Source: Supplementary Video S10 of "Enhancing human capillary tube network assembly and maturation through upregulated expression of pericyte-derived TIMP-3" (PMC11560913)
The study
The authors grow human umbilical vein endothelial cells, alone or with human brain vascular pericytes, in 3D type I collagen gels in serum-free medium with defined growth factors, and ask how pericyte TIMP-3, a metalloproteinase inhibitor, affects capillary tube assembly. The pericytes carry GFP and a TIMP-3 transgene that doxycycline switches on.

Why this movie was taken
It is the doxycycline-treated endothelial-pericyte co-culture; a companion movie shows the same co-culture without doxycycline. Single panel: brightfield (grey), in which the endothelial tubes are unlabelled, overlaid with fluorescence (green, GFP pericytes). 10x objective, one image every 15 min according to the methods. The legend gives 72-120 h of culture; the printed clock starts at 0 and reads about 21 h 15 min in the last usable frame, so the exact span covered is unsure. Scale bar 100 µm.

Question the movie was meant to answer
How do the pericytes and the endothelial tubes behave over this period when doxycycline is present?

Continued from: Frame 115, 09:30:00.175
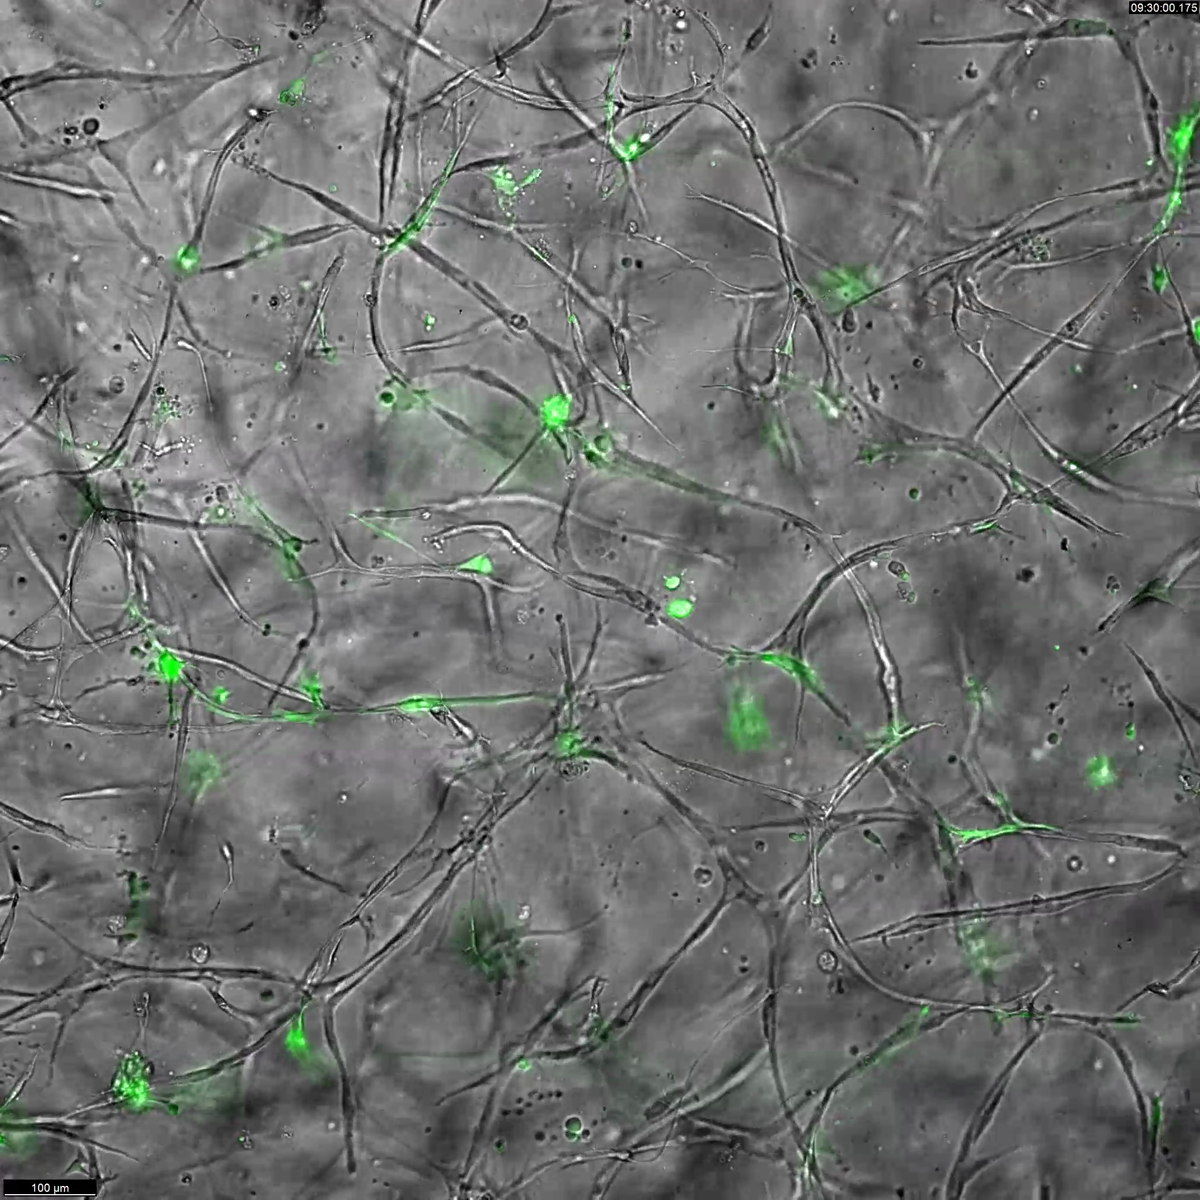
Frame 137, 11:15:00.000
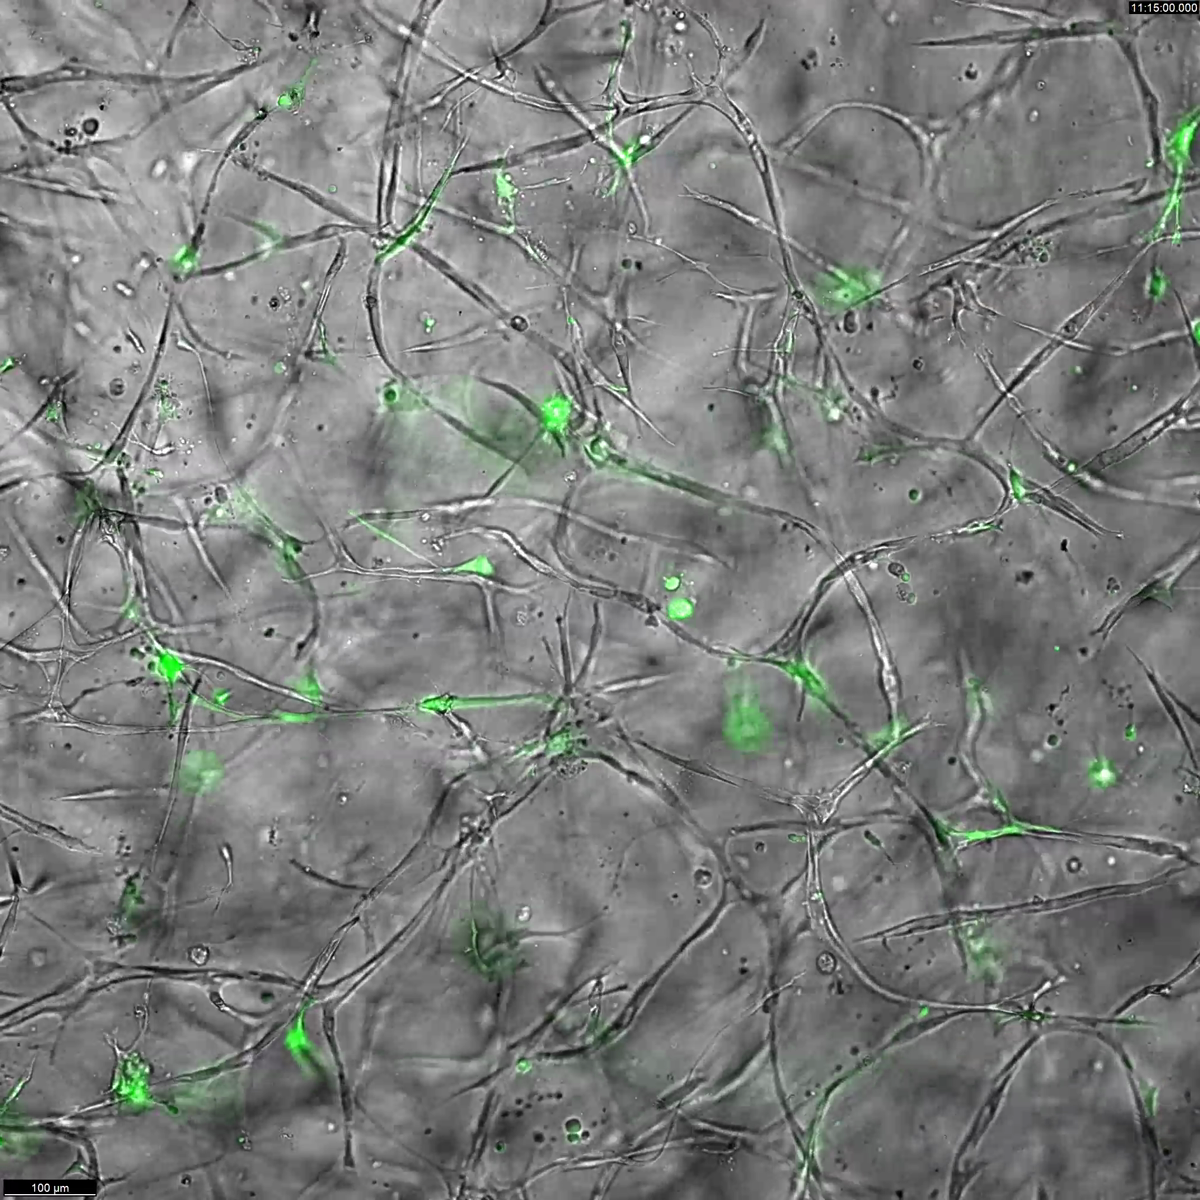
Pericytes are now crawling along endothelial strands, coordinating forward body movement with rear retraction. In the long-process cell, the body advances about 20-25 µm toward the central endothelial hub while its leading process keeps its reach and the trailing signal thins. The pericyte right of centre similarly withdraws from the incoming tube and shifts onto the descending strand. Adhesion turnover and actomyosin contraction probably drive both moves along existing surfaces, so they need not involve fresh collagen cleavage.

Pericyte signal also gathers at the right-hand branch point, consistent with a cell body arriving, though a focus shift may contribute. The upper-central pericyte first stretches its sideways process to about 60 µm, with a fan-shaped tip, around 10:30, then lets it thin and returns to a more longitudinal shape, a protrusion that fails to hold. The central pair stays compact.

Endothelial main branches keep their narrow calibre, but a fine strand at upper right now looks discontinuous, suggesting local retraction or a change in depth. Doxycycline has therefore not abolished pericyte motility; whether TIMP-3 slows it remains unresolved here.

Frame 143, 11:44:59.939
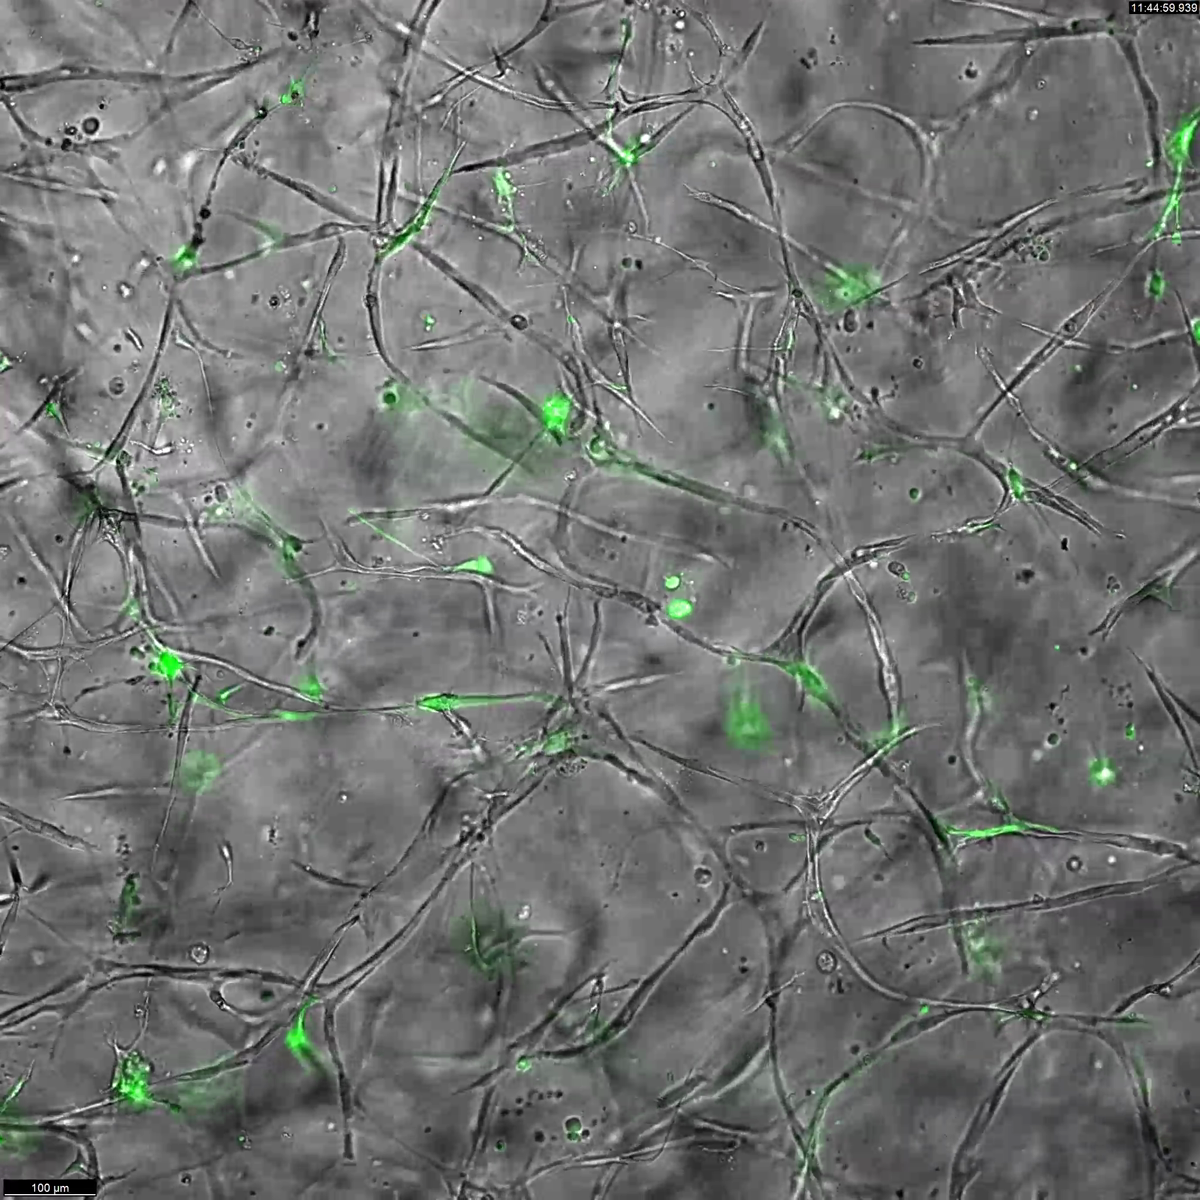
The co-culture stays largely stable over this half hour: endothelial branches keep their architecture and narrow calibre, with no convincing new fusion, widening or collapse. Apparent shifts at sprout tips are no larger than the drift between neighbouring frames, so they do not show endothelial invasion.

Pericytes again change shape more than position. The small pericyte between the two converging strands at lower left thins from a compact patch into an oblique streak, probably by extending a process between them. The upper-left pericyte's process toward the neighbouring strand looks shorter and dimmer, consistent with retraction, though focus may contribute. The long-process cell holds its body and reach after its recent advance, so its crawling is probably episodic, with adhesions holding during pauses. The slender process near the blind sprouts also persists without drawing its cell body forward.

The central pair stays rounded. Such a pause is too short to attribute to TIMP-3.

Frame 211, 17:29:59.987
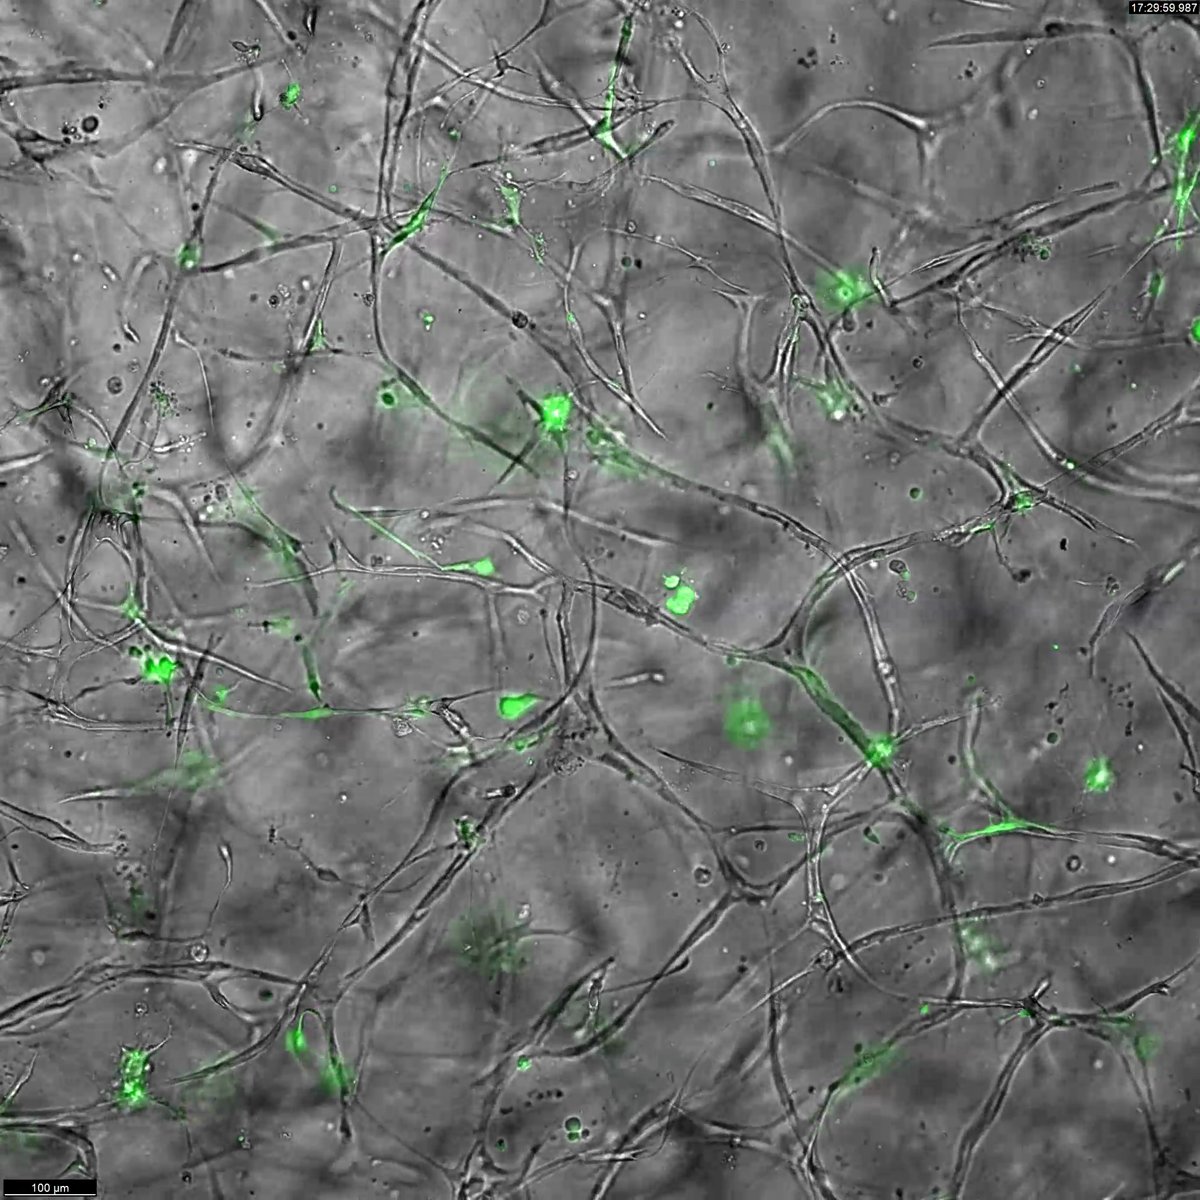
Pericytes make their largest rearrangements so far, and endothelial sprouts keep invading, so doxycycline has stopped neither. The long-process pericyte ends its pause: within about two hours its rear releases and its body gathers roughly 80 µm nearer the central hub. It then stays compact without dividing for over three hours, which fits actomyosin contraction with weak re-spreading rather than mitotic rounding.

Right of centre, pericyte signal shifts down the strand and concentrates at the next junction. At the upper-central junction, a compact pericyte moves off and becomes a long streak up the ascending branch. At the lower-left branch point, a pericyte straddles the fork and its signal gradually redistributes onto the descending endothelial branch; two bodies now lie on either side, by division or the arrival of a second cell. The lower cell of the central rounded pair, which had shrunk slightly, swells out a second, smooth lobe in the last half hour. That fits a large membrane bleb from an ailing cell, although early division cannot be excluded.

Endothelial sprouts lengthen by tens of micrometres at upper left and left of centre. At lower right, one reaches the curved tube, a possible anastomosis. Tubes remain narrow; TIMP-3's contribution is still untested here.

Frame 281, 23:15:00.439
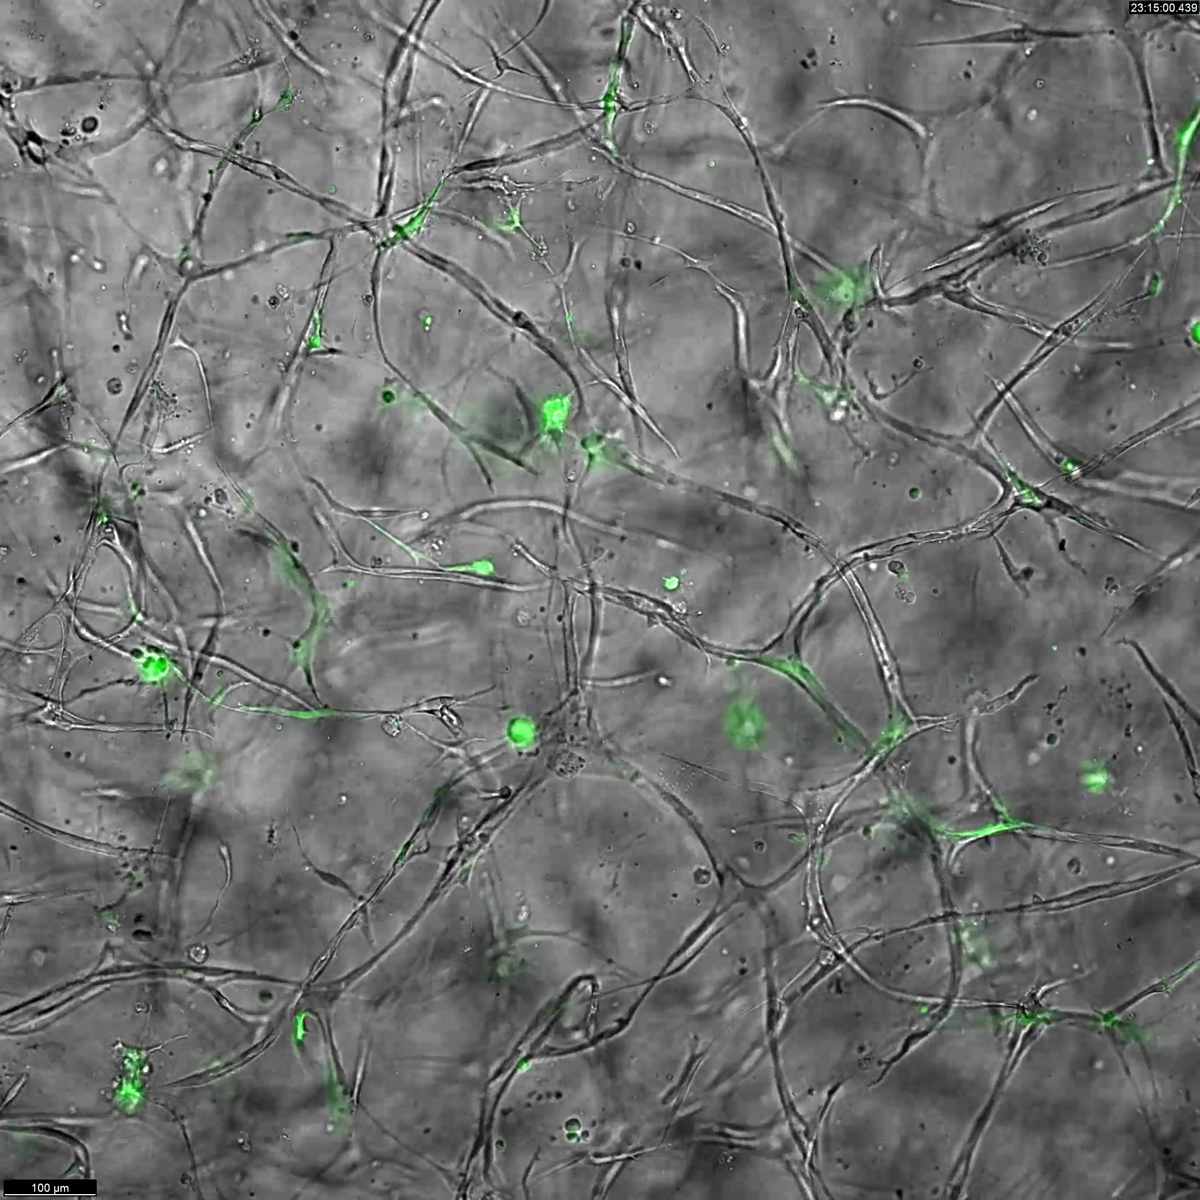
Pericytes now diverge in fate while endothelial cells keep extending and locally pruning the network. One of the central pair loses its GFP within about three hours: its textured lower body empties first, the smooth bleb it had pushed out then fades, and only faint debris remains. This fits failing membrane integrity and death, not division; its smaller neighbour keeps its GFP. The pericyte beside the central hub first drifts back slightly, then lets go of its tapered attachment at about 21:45 and becomes spherical, lying some 25 µm off its strand, close to the neighbouring cord. That could be mitotic entry, detachment or stress, since no division follows.

Other pericytes spread along tubes: left of centre, separate patches become a continuous streak along a strand, and at upper right a branched cell becomes a smooth process. Right of centre, a compact body disperses along its branch, consistent with re-spreading.

A right-hand endothelial sprout lengthens by roughly 50 µm. At upper centre, an advancing sprout tip reaches the pericyte-bearing junction and becomes continuous with it, while a short branch leaving the same junction shortens until it is gone, so the cells appear to gain one link and give up another. Lower-central tips form a closed loop. Both joins are probable anastomoses, though depth could mislead. The network stays narrow and mostly intact, but TIMP-3's role needs the untreated culture.

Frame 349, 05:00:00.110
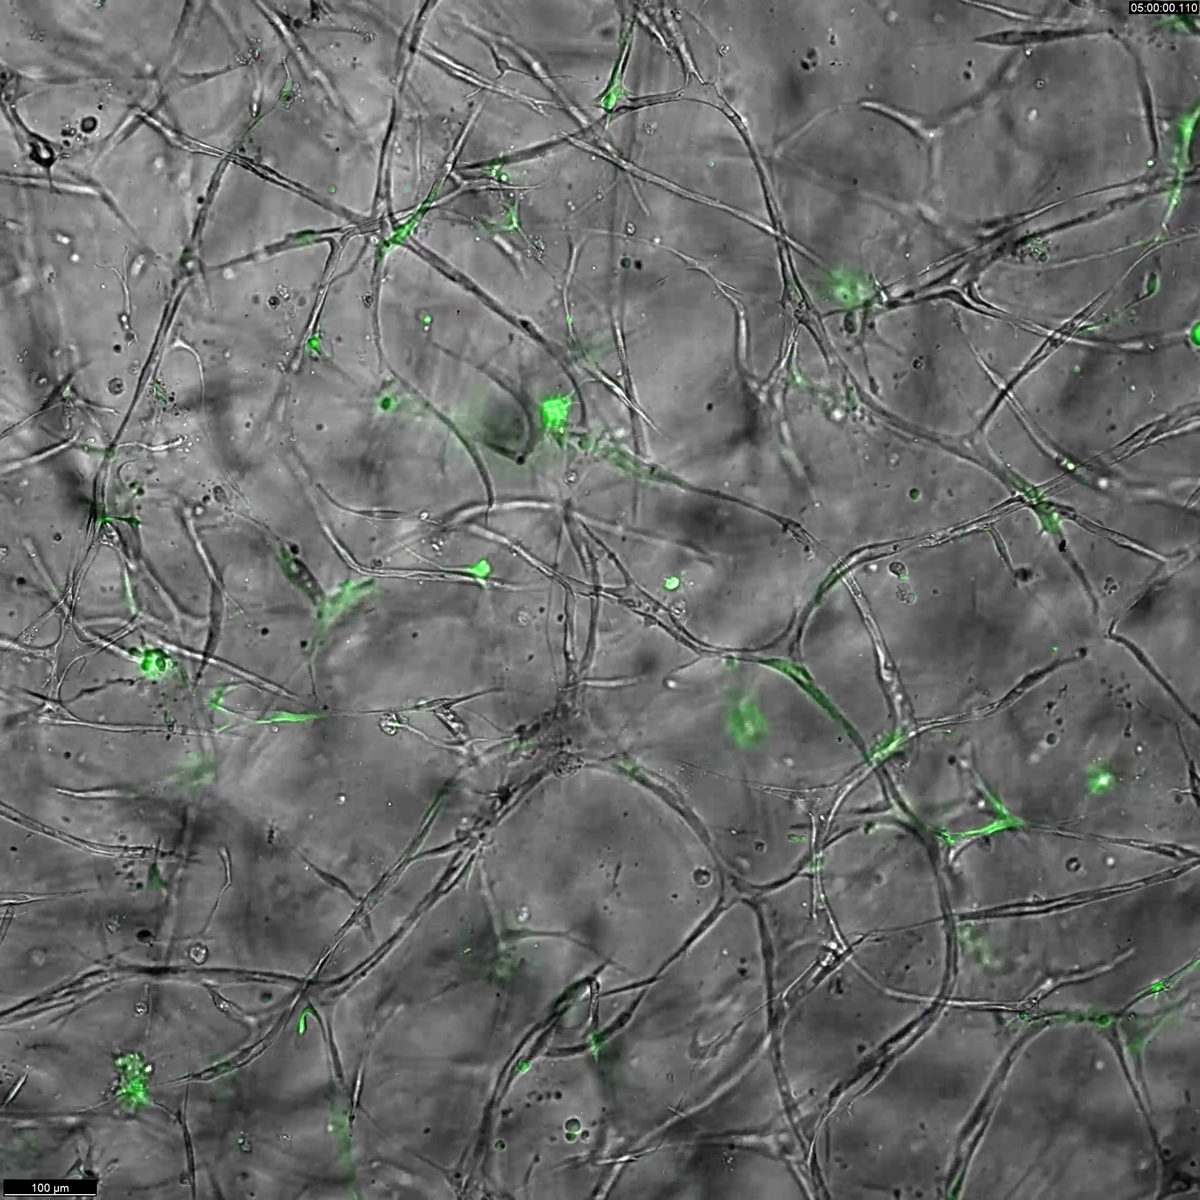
Endothelial sprouts are still joining the network, while one more pericyte is lost and others reorient (the clock has passed 24 h, so this spans 5 h 45 min). The spherical pericyte beside the central hub stays bright for about an hour, then loses nearly all its GFP between one image and the next, within 15 minutes, leaving only granular, dim remnants and no daughters. Such abrupt emptying fits membrane rupture better than mitosis or bleaching.

Left of centre, the streaked pericyte first grows a side protrusion, then gathers its body into that branch as its old tail thins, a change of polarity. Nearby, the slender process withdraws without its cell ever following. The pericyte by the upper-central tube re-elongates along it.

At right, an endothelial branch grows down to meet another tube tip, with a pericyte shifting onto its base. A neighbouring sprout lengthens about 50 µm, and lower-right tips now look continuous, another probable anastomosis. Invasion therefore persists with doxycycline, while tubes remain narrow. TIMP-3 might still limit widening, but this culture alone cannot show that.

